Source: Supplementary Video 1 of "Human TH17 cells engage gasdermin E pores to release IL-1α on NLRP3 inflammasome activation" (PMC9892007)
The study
The authors examine which signalling molecules human Th17 cells release and how, and test whether fluid from Th17 cultures affects how human blood monocytes handle the fungus Candida albicans.

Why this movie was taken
It is the medium-only control for companion movies in which monocytes were pretreated differently. Human CD14+ monocytes (unlabelled, seen in bright-field, grey) were kept in control medium for 18 h. C. albicans yeast labelled with the green dye FITC was then added; the methods describe it as heat-killed, at a stated 1:3 ratio. Green marks the yeast label, not a monocyte marker. Imaging was at 37 °C and 5% CO2 with a ×10 objective for 5 h. The methods give 10-min intervals, but the 151 frames would fit about 2 min, so the interval is uncertain. The picture is a 2 × 2 arrangement, probably the four fields imaged per well. No clock or scale bar is visible in the frames supplied.

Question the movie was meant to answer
Without any pretreatment, how do monocytes and the labelled yeast behave together over time, and does the green signal change in amount or location?

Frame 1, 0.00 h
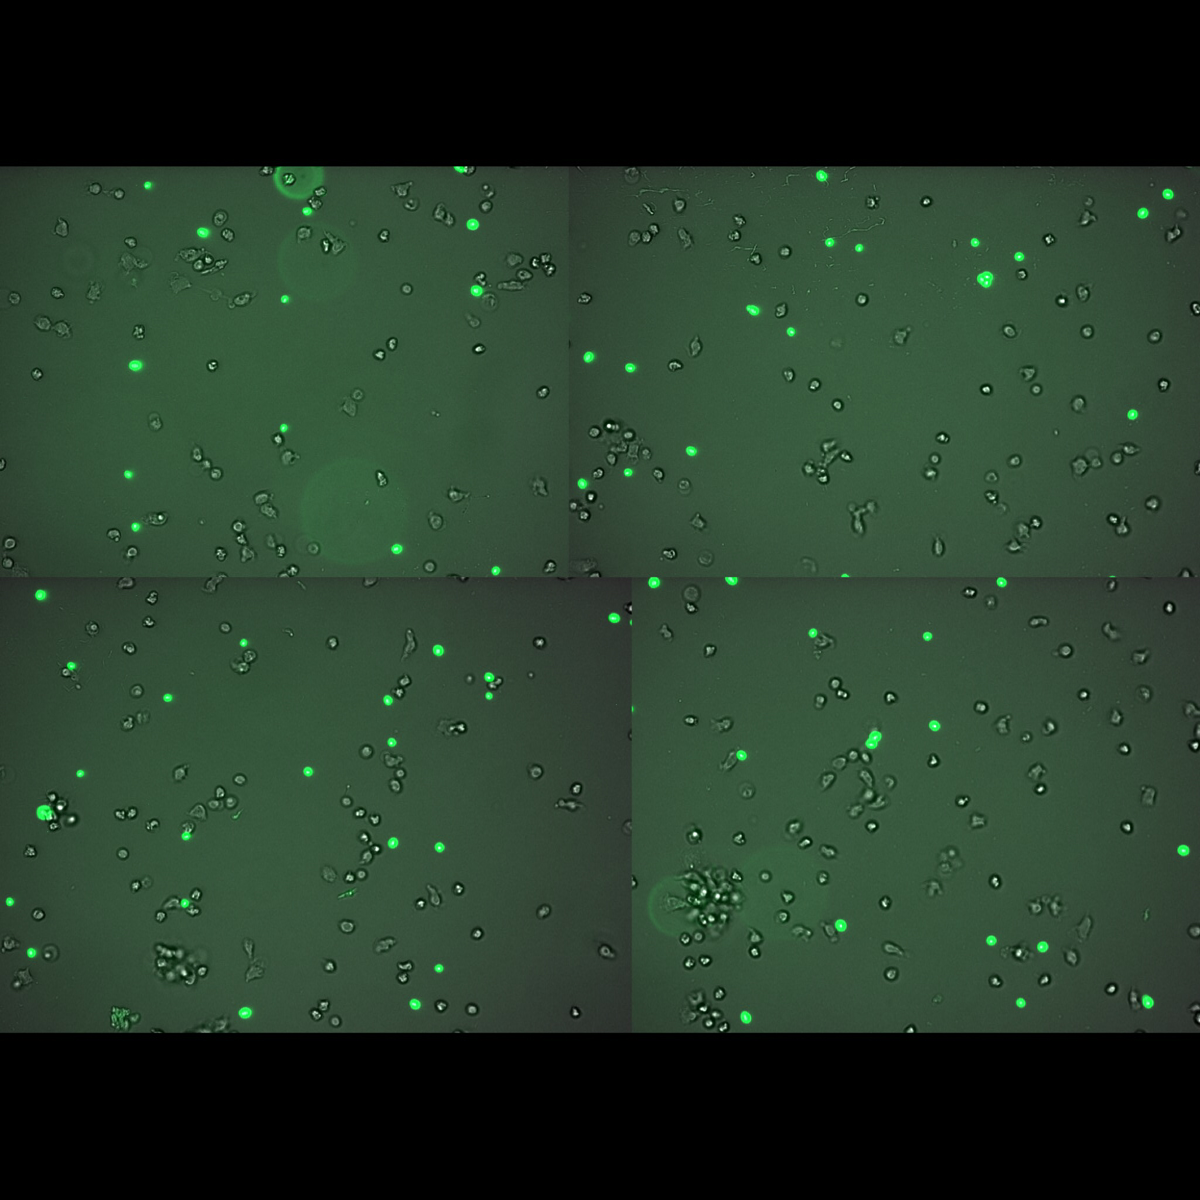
Human blood monocytes are meeting labelled *Candida albicans* yeast after 18 h in plain medium. Monocytes are motile phagocytes. In other work, they recognise yeast wall sugars through receptors such as Dectin-1, which binds β-glucan that heat-killing exposes, and through complement receptors if serum has coated the yeast. Actin then drives membrane around the particle, and the phagosome acidifies and fuses with lysosomes. Killed yeast cannot bud or form hyphae, so any redistribution of label should come from monocytes carrying or gathering yeast, or from drift. FITC dims in acid, so fading could mean phagosome maturation, but also bleaching or loss of dye.

This control asks how much capture unprimed monocytes achieve without Th17 fluid. At the start, the monocytes are mixed in state: many are rounded, while others are spread, angular or elongated, suggesting adhesion and probably crawling. Some already sit in clumps. Most FITC-labelled yeast lie singly and bright between cells and are clearly outnumbered by monocytes, so encounters should depend largely on monocyte migration. A few yeast touch monocytes, and one larger labelled mass has several cells beside it, but this view cannot separate contact from engulfment. Faint large discs are probably out-of-focus labelled material, perhaps yeast still settling.

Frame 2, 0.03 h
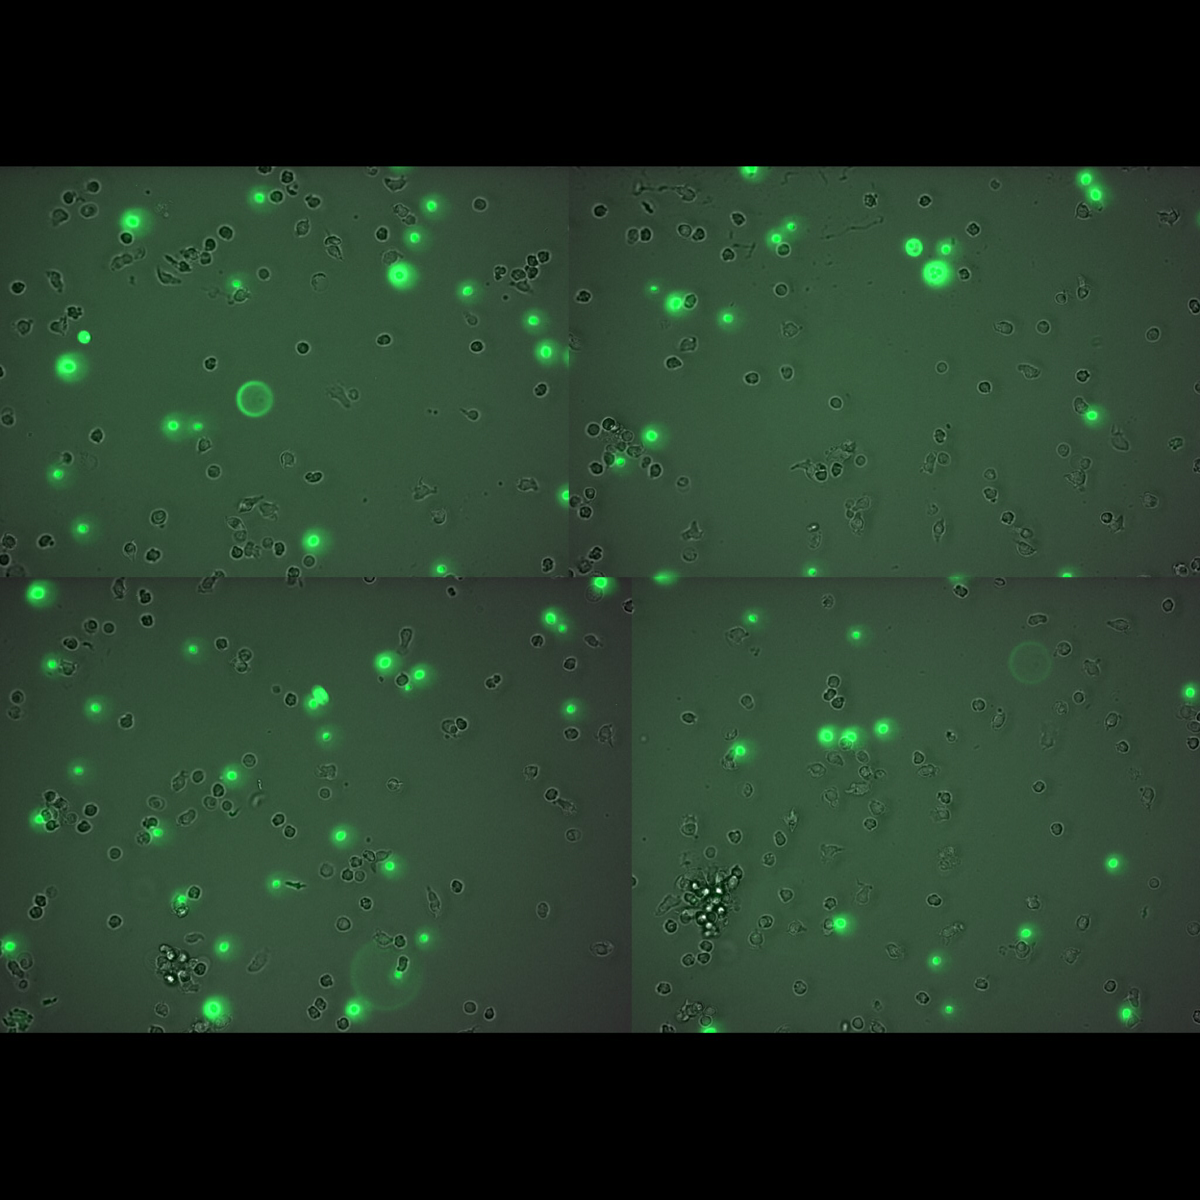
Most labelled yeast are still loose and are being carried by the medium, while the monocytes hold to the substrate. In all four fields, many yeast have shifted the same way, by several cell diameters, past monocytes that barely moved. *C. albicans* yeast are non-motile and these are reportedly killed, so the shared direction points to flow, probably convection or stirring left over from adding the yeast, rather than transport by phagocytes. This corrects my earlier emphasis on monocyte migration: drift also drives encounters now.

A few yeast barely moved, including some beside monocytes. Those may be tethered through receptors such as Dectin-1, but others held without an obvious partner and may simply have settled. Engulfment is not demonstrated. The monocytes reshape modestly: one elongated cell is more compact, and another has a thin tail, consistent with active actin and adhesion turnover. The wider FITC halos and darker cells reflect a focus change, so they do not show more label or uptake.

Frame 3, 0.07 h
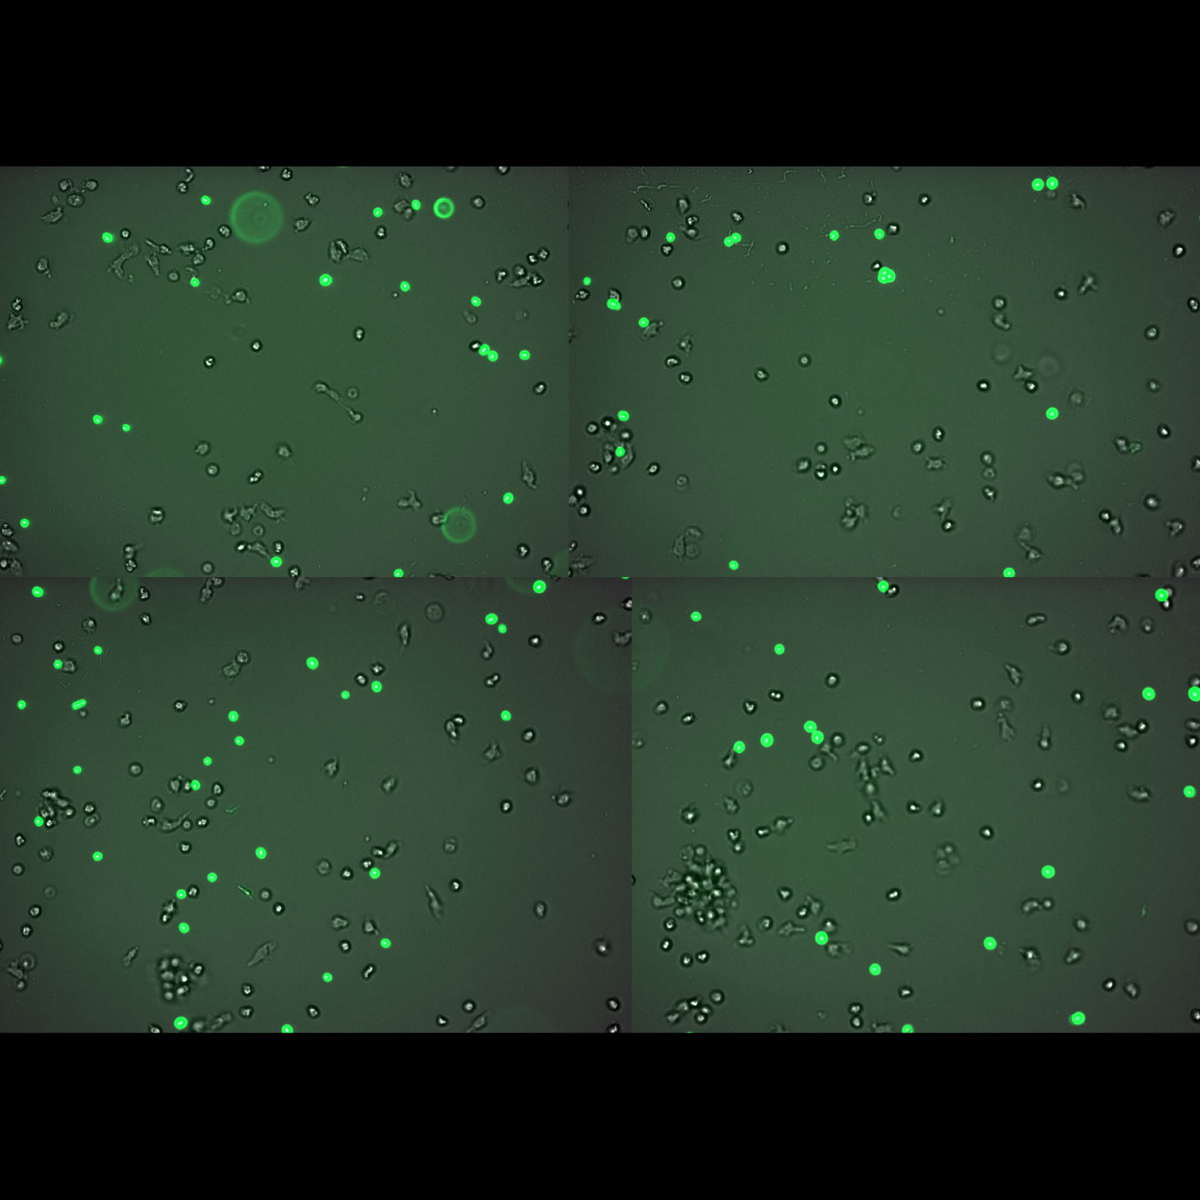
The current is still carrying most yeast the same way, while monocytes stay largely in place and remodel. Yeast pairs keep their spacing as they travel, and a larger labelled mass with no monocyte against it moves on at a similar pace, which fits passive drift. Against one small monocyte clump, where a larger labelled mass lay at the start, only a single yeast now sits at the edge. The original mass has probably drifted off, so the cells beside it did not hold it firmly.

Drift now appears to deliver targets: a pair of yeast has come up against a rounded monocyte that was alone and barely moved, and other yeast lie beside spread cells. One yeast stays within a monocyte clump despite the flow, so it may be tethered, but yeast held in the open show that settling alone can do this. Neither case demonstrates engulfment.

One irregular monocyte has stretched into a long dumbbell, probably because actin pushes its ends apart while both remain adherent, although two joined cells are possible. Other monocytes have extended or rearranged, so they are active in plain medium. The FITC spots are sharper through refocusing, not loss of label.

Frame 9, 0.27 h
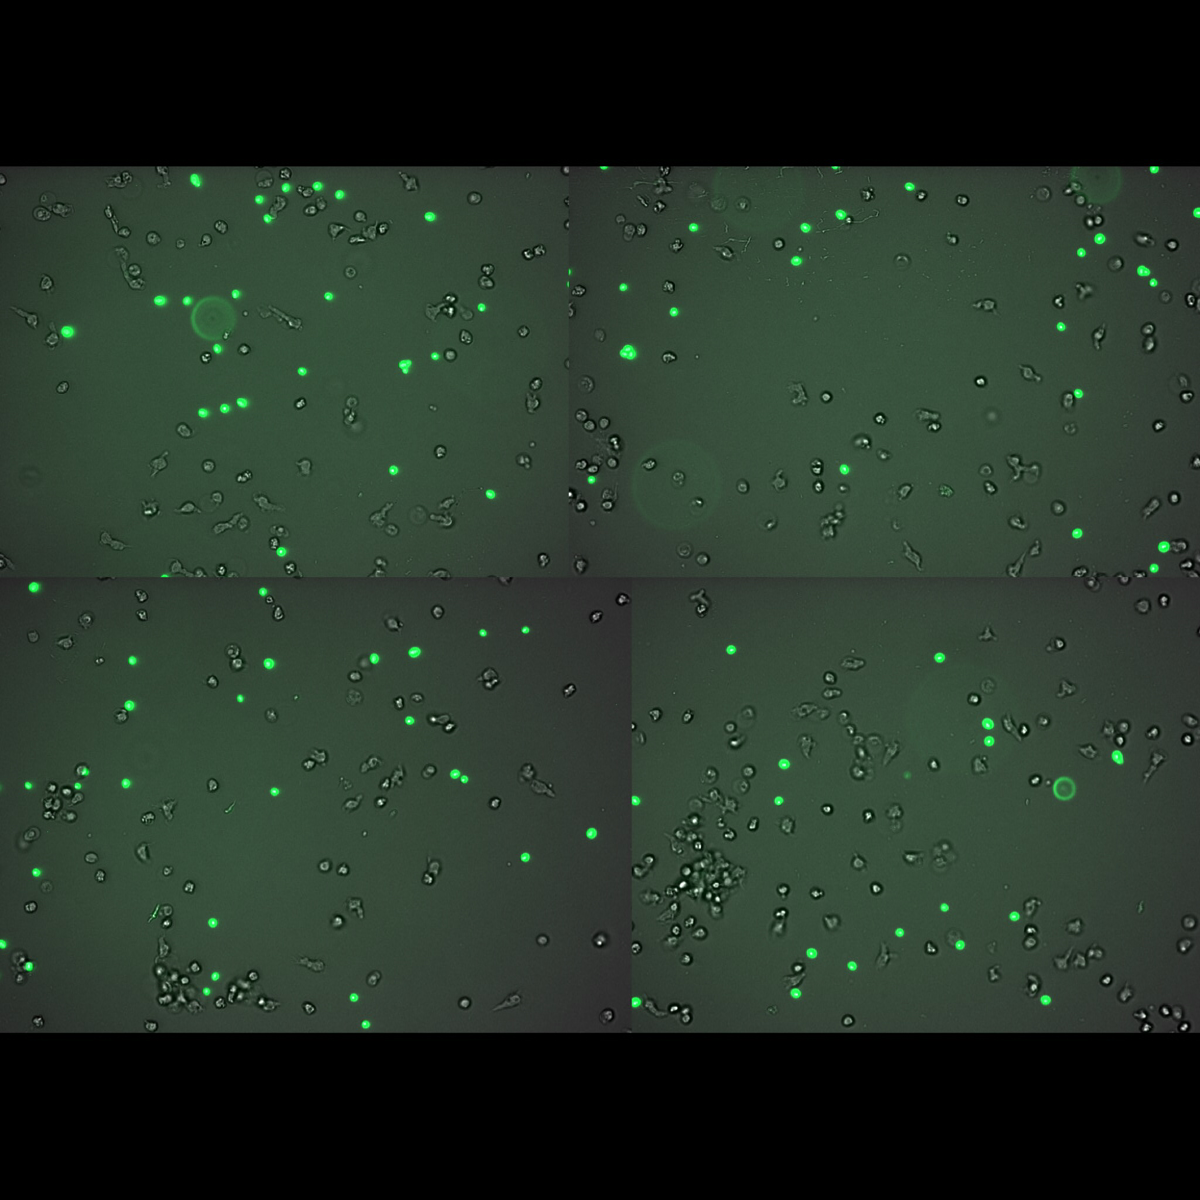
The current is weakening but still moves loose yeast past the monocytes. A close trio and the larger labelled mass keep travelling the same general way, in mostly shorter steps, and the trio spreads apart as it goes. Shared drift falls from about three monocyte diameters per frame to under two, and it turns. That suits settling medium or slow convection, not carriage by phagocytes.

The FITC-labelled yeast in one monocyte clump stays with those cells while free yeast pass, but it slides about two cell diameters, from between the cells to the clump's outer rim. It is slowed rather than fixed: loose receptor binding, perhaps through Dectin-1, or simple trapping between cells would both fit, and engulfment remains unproven.

Monocytes are now more mobile than I said earlier: several change position, and one loose group shifts the same way as the yeast but much less, so some cells may be weakly attached as well as crawling. Cells also accumulate around two clumps, one of which broadens, probably through migration and adhesion with some help from flow. Spread monocytes keep reshaping. Across the fields, yeast label shows no clear loss or general concentration in monocytes.

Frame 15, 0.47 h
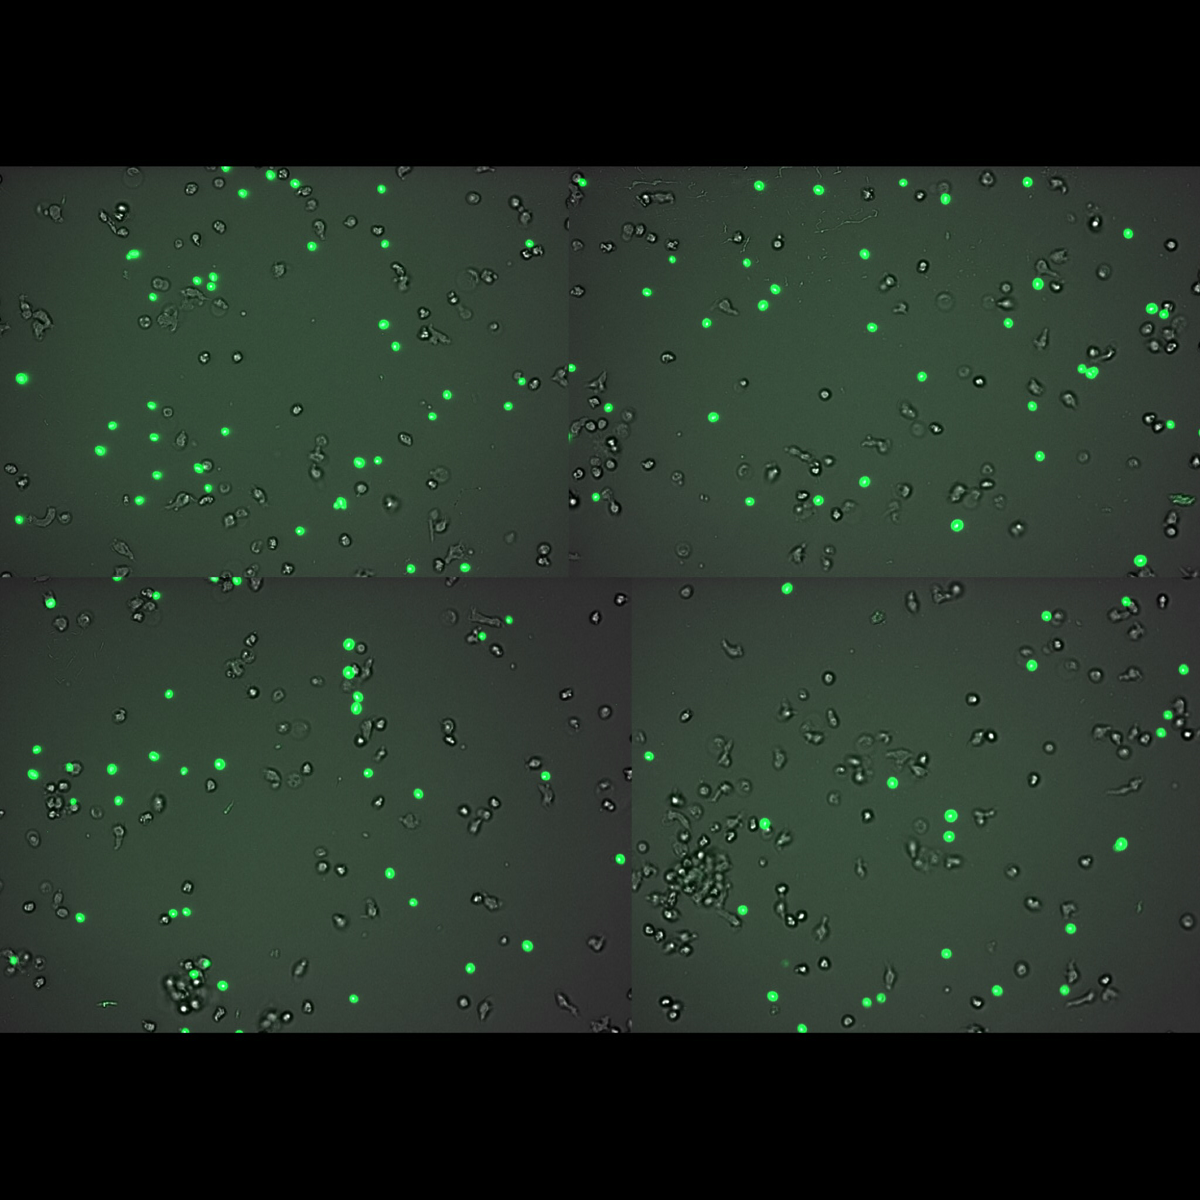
More yeast are reaching the monocyte layer as the medium settles. Several faint discs come and go, and in two fields one is followed by a sharp FITC-labelled yeast nearby, which supports my guess that they are yeast still sinking. The diffuse FITC glow has more than halved since the start while free yeast stay as bright, which fits suspended yeast leaving the medium. The rise in yeast, clearest in one field, therefore probably reflects delivery, not budding, which killed cells cannot do.

Monocytes are meanwhile gathering. The broad clump I described as widening now pulls into a tighter knot as its neighbours separate, so the widening was temporary. Cell–cell adhesion and actomyosin contraction probably drive this, and two yeast arrive at the knot's edge. The largest clump also tightens around an almost label-free core, so clumping does not require yeast at its centre. The yeast I described at another clump's rim slips clear of it by about a cell diameter, so that contact did not hold.

Two drifting yeast converge, then shift slowly beside an elongated monocyte, and two more arrive near it. Receptor tethering is possible, but shared drift could explain it; all four stay bright and distinct, so engulfment remains unshown. Most label is still outside clumps.

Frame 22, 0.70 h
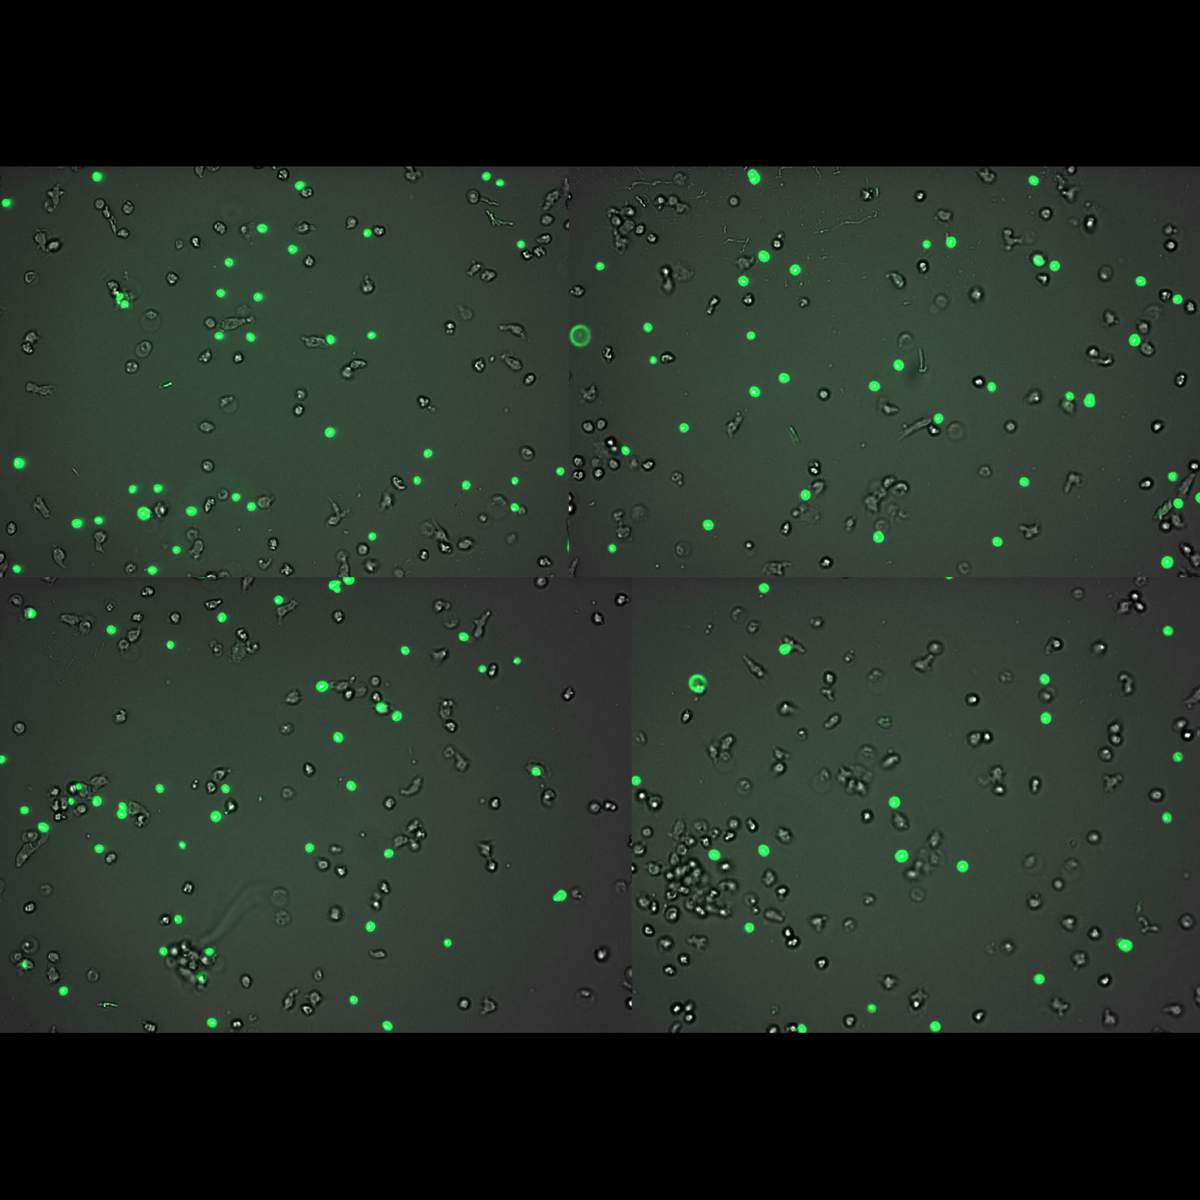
The monocytes now make their first contact that lasts, although the medium still supplies and moves most yeast. In the field with the tight knot, a monocyte touches a bright yeast early in this interval, crawls against it and then spreads around it, and the pair stays together to the end while loose yeast drift on. Actin-driven spreading over a receptor-bound particle would produce this, and it may be the start of engulfment, but the yeast could still lie on the surface; its FITC is as bright as that of free yeast.

Other contacts are looser. The four yeast beside the elongated monocyte rearrange as that cell changes shape: two end close together next to a monocyte, one sits at another edge of the cell group, and one comes free, which fits jostling by crawling cells.

More yeast now line the small monocyte clump in the same field, while the tight knot keeps several at its rim. Cell–cell adhesion probably preserves these groups, and drift plus receptor binding could collect yeast at their edges. The largest clump's core remains almost label-free.

Settling gains direct support: one labelled ring is replaced by a bright yeast at the same spot, which then stays nearly still. Most label remains bright and outside monocytes, so acid quenching is not evident.

